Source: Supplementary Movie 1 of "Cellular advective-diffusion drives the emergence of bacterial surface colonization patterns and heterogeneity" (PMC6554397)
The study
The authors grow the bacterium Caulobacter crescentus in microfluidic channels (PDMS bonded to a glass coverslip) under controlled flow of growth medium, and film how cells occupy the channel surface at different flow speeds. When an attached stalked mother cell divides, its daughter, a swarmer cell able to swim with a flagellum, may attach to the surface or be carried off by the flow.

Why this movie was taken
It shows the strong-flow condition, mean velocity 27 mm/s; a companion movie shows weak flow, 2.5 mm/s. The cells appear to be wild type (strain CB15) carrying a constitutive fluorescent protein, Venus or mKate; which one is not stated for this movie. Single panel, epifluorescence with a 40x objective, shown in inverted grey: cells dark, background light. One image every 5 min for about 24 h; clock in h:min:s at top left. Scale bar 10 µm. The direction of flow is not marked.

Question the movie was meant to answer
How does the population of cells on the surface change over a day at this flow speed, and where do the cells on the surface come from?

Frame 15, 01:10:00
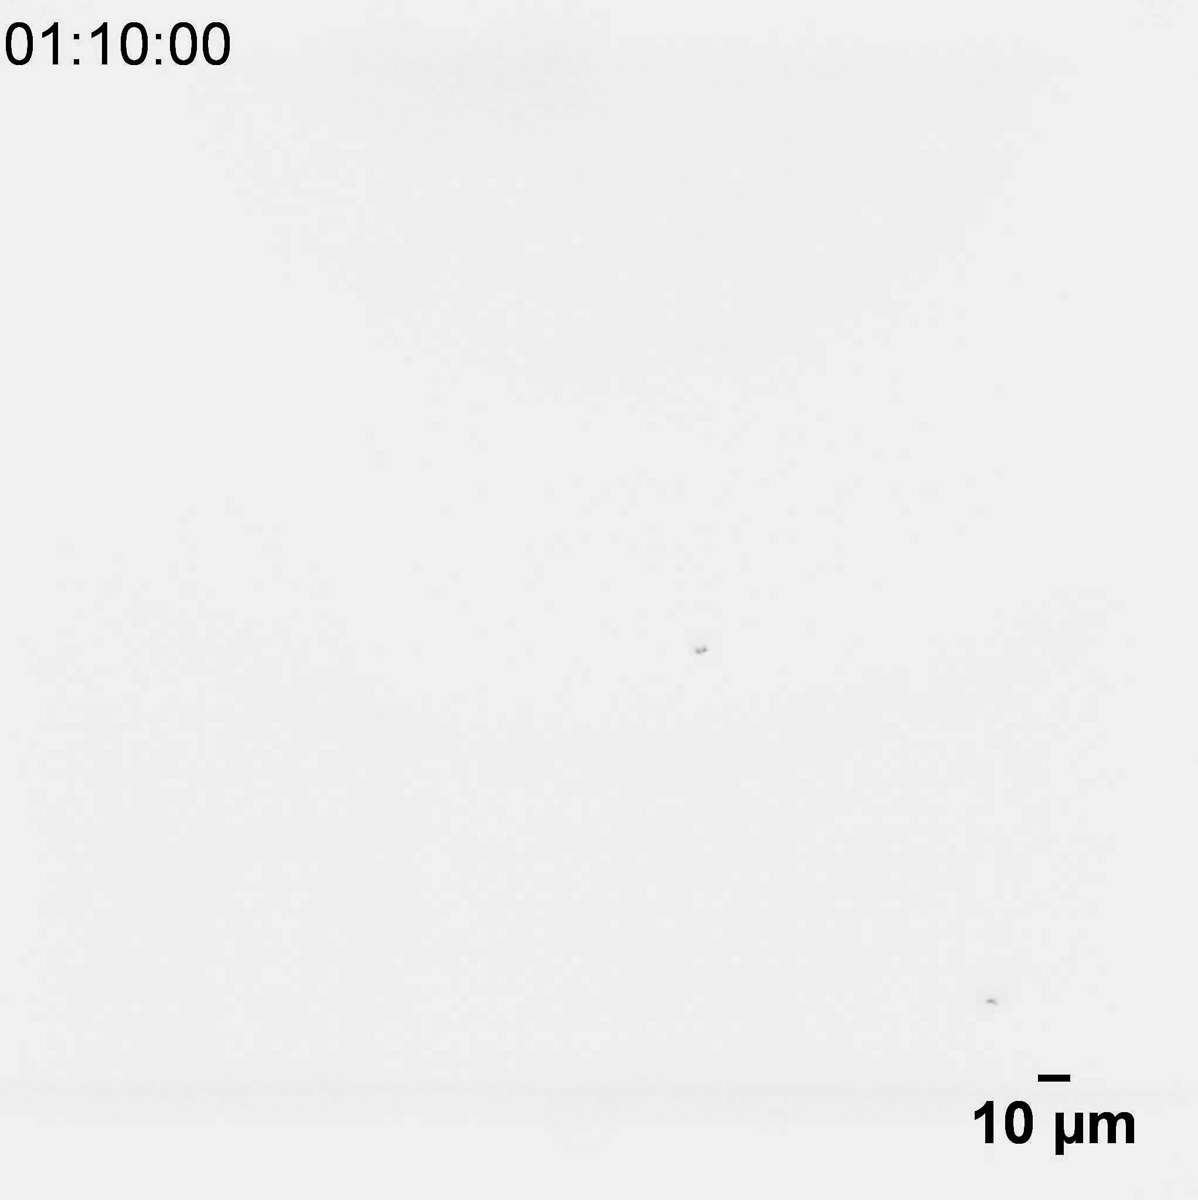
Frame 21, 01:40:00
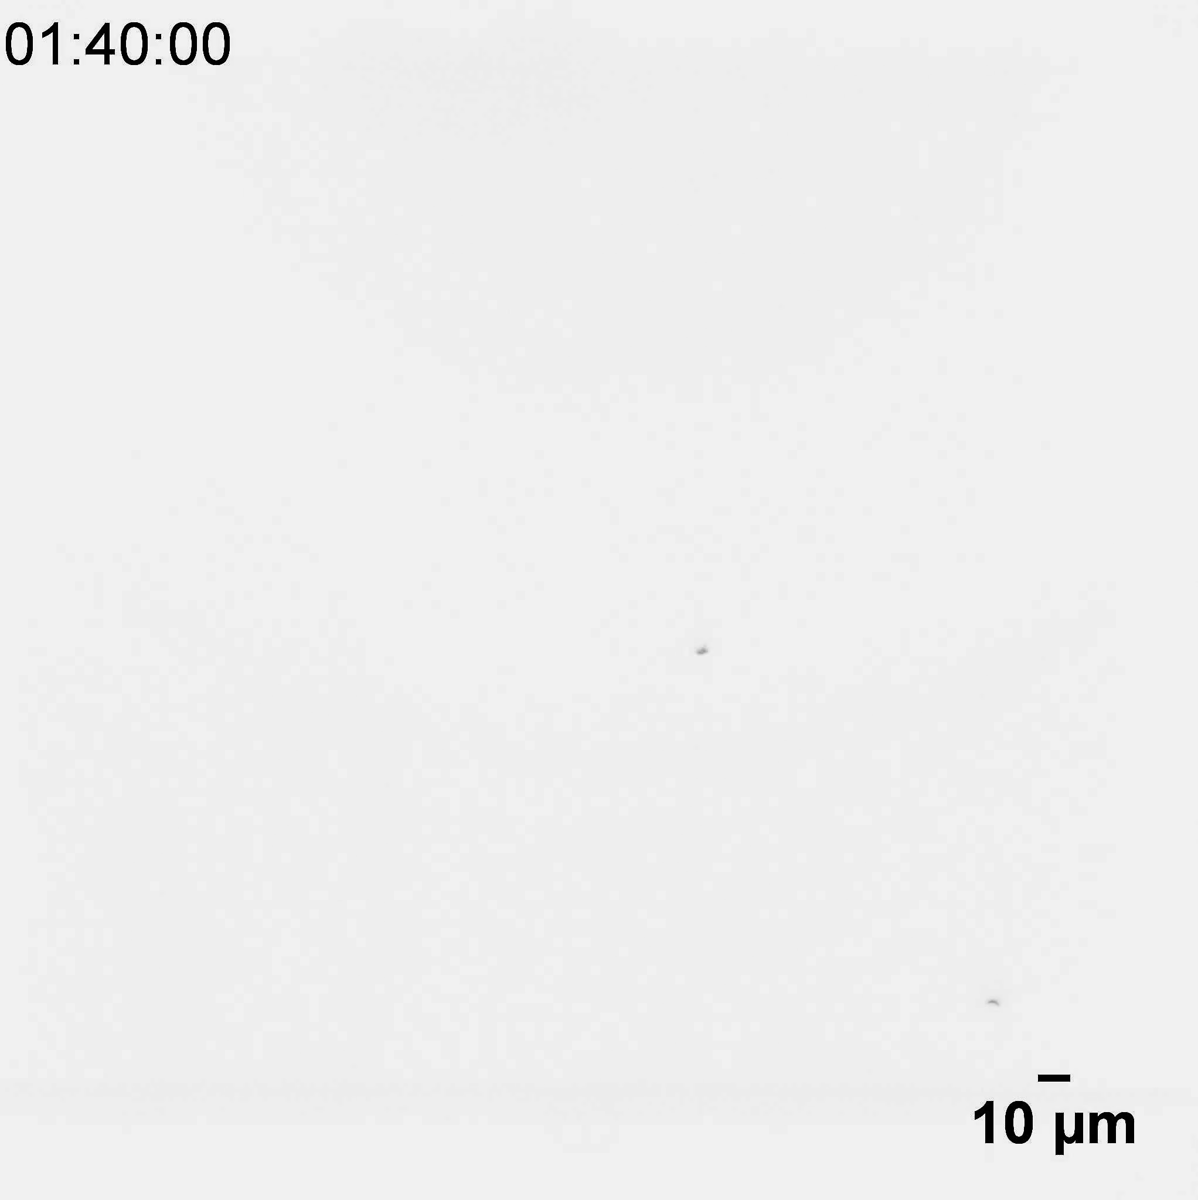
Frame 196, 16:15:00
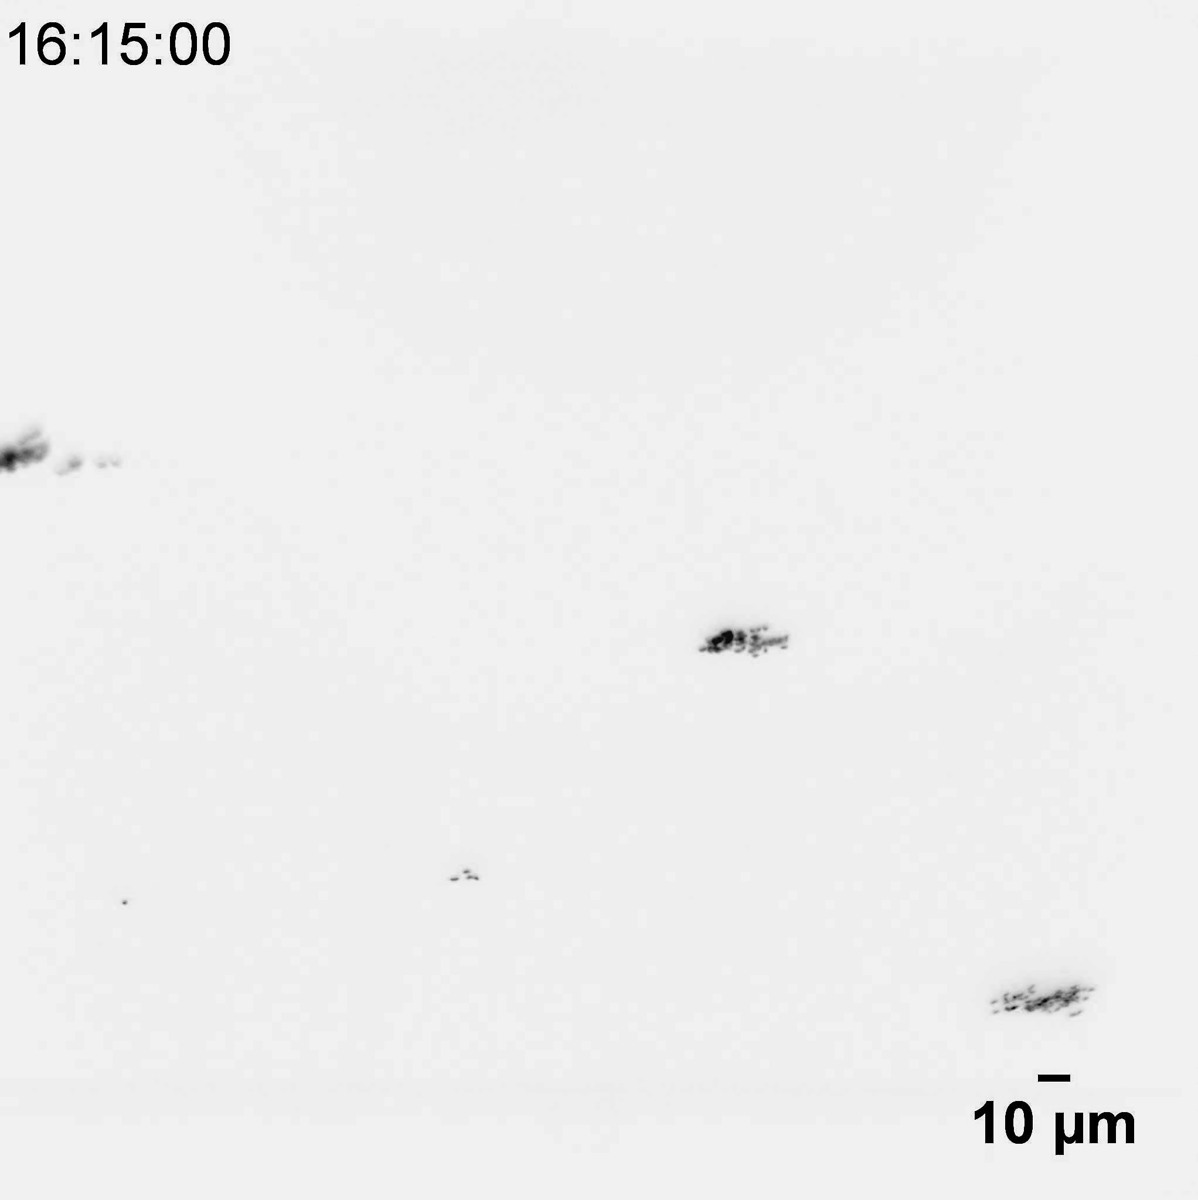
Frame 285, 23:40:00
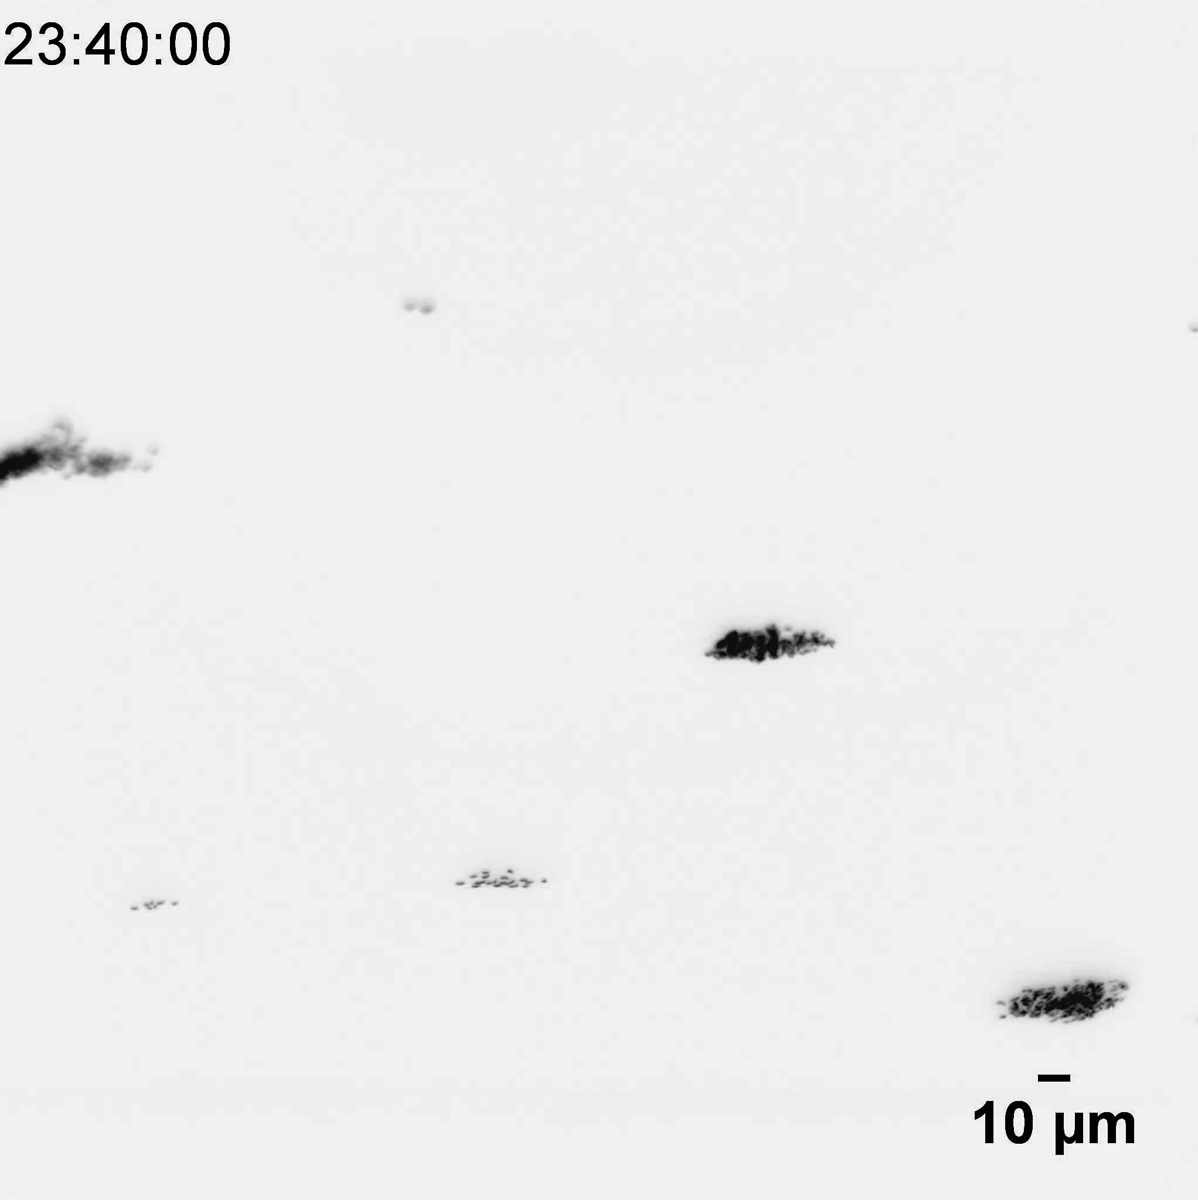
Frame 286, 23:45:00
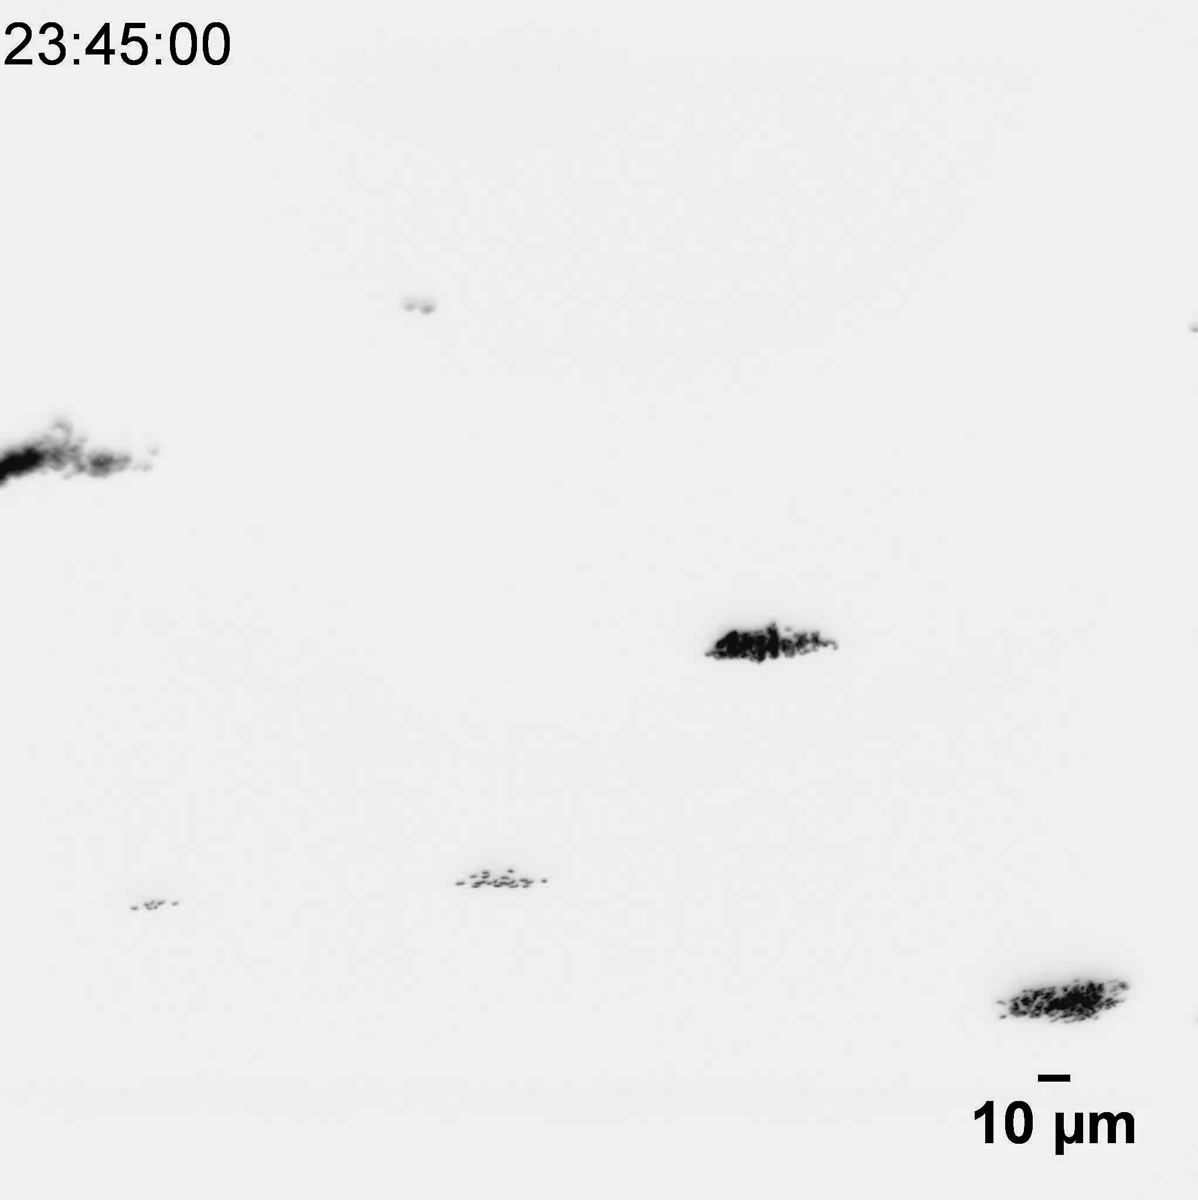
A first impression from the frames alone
Late downstream arrivals lie nearly in line, along the flow, with families upstream of them. Seen: both cells that appear at the downstream edge at about 21:25 sit almost on the along-channel line of an attached family. One is about 20 µm beyond the tip of the crescent founder's colony. The other is more than 200 µm downstream of the blurred pair, yet only roughly 7-10 µm off it sideways. Inference: a newborn lost from a mother near the wall may stay in the slow layer, keep its lateral position, and anchor far downstream on the same streamline. That would add a second, long-range mode of local descent and would make 'arrival from elsewhere' partly wrong. With only two cells, chance alignment is quite possible, and flow direction is inferred.

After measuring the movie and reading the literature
Late arrivals in line with families: probably chance
Two bacteria that settled late at the downstream edge do lie nearly in line with families upstream, but chance would give this fairly often, and the one family small enough to check lost no visible offspring when its supposed descendant appeared.

When an anchored Caulobacter divides in fast flow, its daughter either sticks beside it or is swept away. The first reader noticed that two cells settling late at the downstream edge lay nearly in line with existing families, and wondered whether swept-away daughters settle far downstream on the same streamline. Descent itself cannot be tested here: the movie has one colour, and there is no second movie at this flow. The one decisive check available came out against it.

The placement is real for both cells. A appears between frames 257 and 258 (21:25) and B one frame later. Stage drift is sub-pixel and runs the other way. A lies about 6 µm sideways from a blurred pair 244 µm upstream; B lies within the lateral span of the crescent founder's colony, about 24 µm beyond its tip.

With six families in the field, 21-36% of lateral positions lie within 7 µm of one. Two random cells would align this well 4-8% of the time, before allowing for a pattern picked by eye. The other three clear arrivals lay 50-137 µm off any visible family to their left, so two of five are in line.

The blurred pair is small enough to follow. It clearly lost a newborn twice, at frames 241-242 and 283-284, with signal drops of 3614 and 3039 against frame noise of 189. When A appeared the change was only -140. A swept-away cell would cross 244 µm in about a second or less (inference), so A is unlikely to be that pair's offspring unless it lingered for 80 minutes. Neither loss was followed by an arrival in view in the same interval. The colony upstream of B fluctuates by more than one cell's signal, so B's parentage is open.

In the weak-flow movie, 420 isolated arrivals showed no significant excess in lanes downstream of existing cells (ratio about 1.04, z about 1); planted descent was detected at 10-20% but not 5%. A cruder null gave z=1.8, but ignored a density gradient.

The paper already names local attachment and later reattachment, and its five figures contain no directional test. It films 9 mm downstream of the inlet, with many clusters upstream. A Vibrio cholerae study modelled long-range downstream re-attachment with wide sideways spread. Only the narrow-lane form would be new.

Chance landing of strays from out of view is most likely, about 80%; that source is inferred. Lane-keeping descent remains possible, mainly for B. Two-colour founders filmed over wide fields would decide it.

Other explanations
(1) Long-range in-line descent from the visible families, about 12%, mainly for B. For: small offsets; 244 µm near the wall takes about a second or less, so lateral position could be kept (inference). Against: for A no loss in the right interval, unless the newborn lingered about 80 min; 0 of 2 pair losses gave an arrival in view; no excess in movie 2.
(2) Shared lanes from a common upstream source, without descent from these families, about 6%. Against: 0 of 3 other arrivals in line; otherwise untestable here.
(3) Drift or encoding artefact, about 2%. Against: sub-pixel shifts, wrong direction, no refresh jump.

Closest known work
Nearest: PMC5901778 (opened by passages; V. cholerae model and experiments): detached cells relocate downstream, with a hypothesised long-range surface re-attachment. Same idea; differs in organism, and its landing rule allows sideways displacement as large as the downstream distance. Left as new: only the narrow-lane form, which is not shown here.
PMC6554397 (source, opened): names local attachment and later reattachment; no lane alignment or tracing.
PMC6581867 (opened by passages; Caulobacter Tad pili): swarmer attachment, residence and walking against flow; no long-range descent in the passages read.
PMC7275075, PMC6637047 (abstracts only): flow-controlled attachment on curved surfaces; S. aureus microcolonies carried downstream.
The earlier Caulobacter curved-shape paper (source's ref. 20) was not found in the open collection and not read.

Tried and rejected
Drift or refresh artefact: rejected. Movie 2, uniform null: leftward (upstream) excess z=1.8, in favour of the lane idea, but above/below asymmetry (z -2.7 and 2.6) showed a lateral density gradient the null ignored. A shuffled-y null gave conflicting z values and was discarded, because shuffled positions could match cells already present. The smoothed-density null, with planted positives, is the one used. The first loss measure was noisy from background blocks, so it was repeated with a background cut. The founder's colony loss test failed for lack of sensitivity. The object at the left edge at frame 73 was not counted, as rightward drift may have carried it in. One-frame specks (frames 69, 152, 253) ignored.

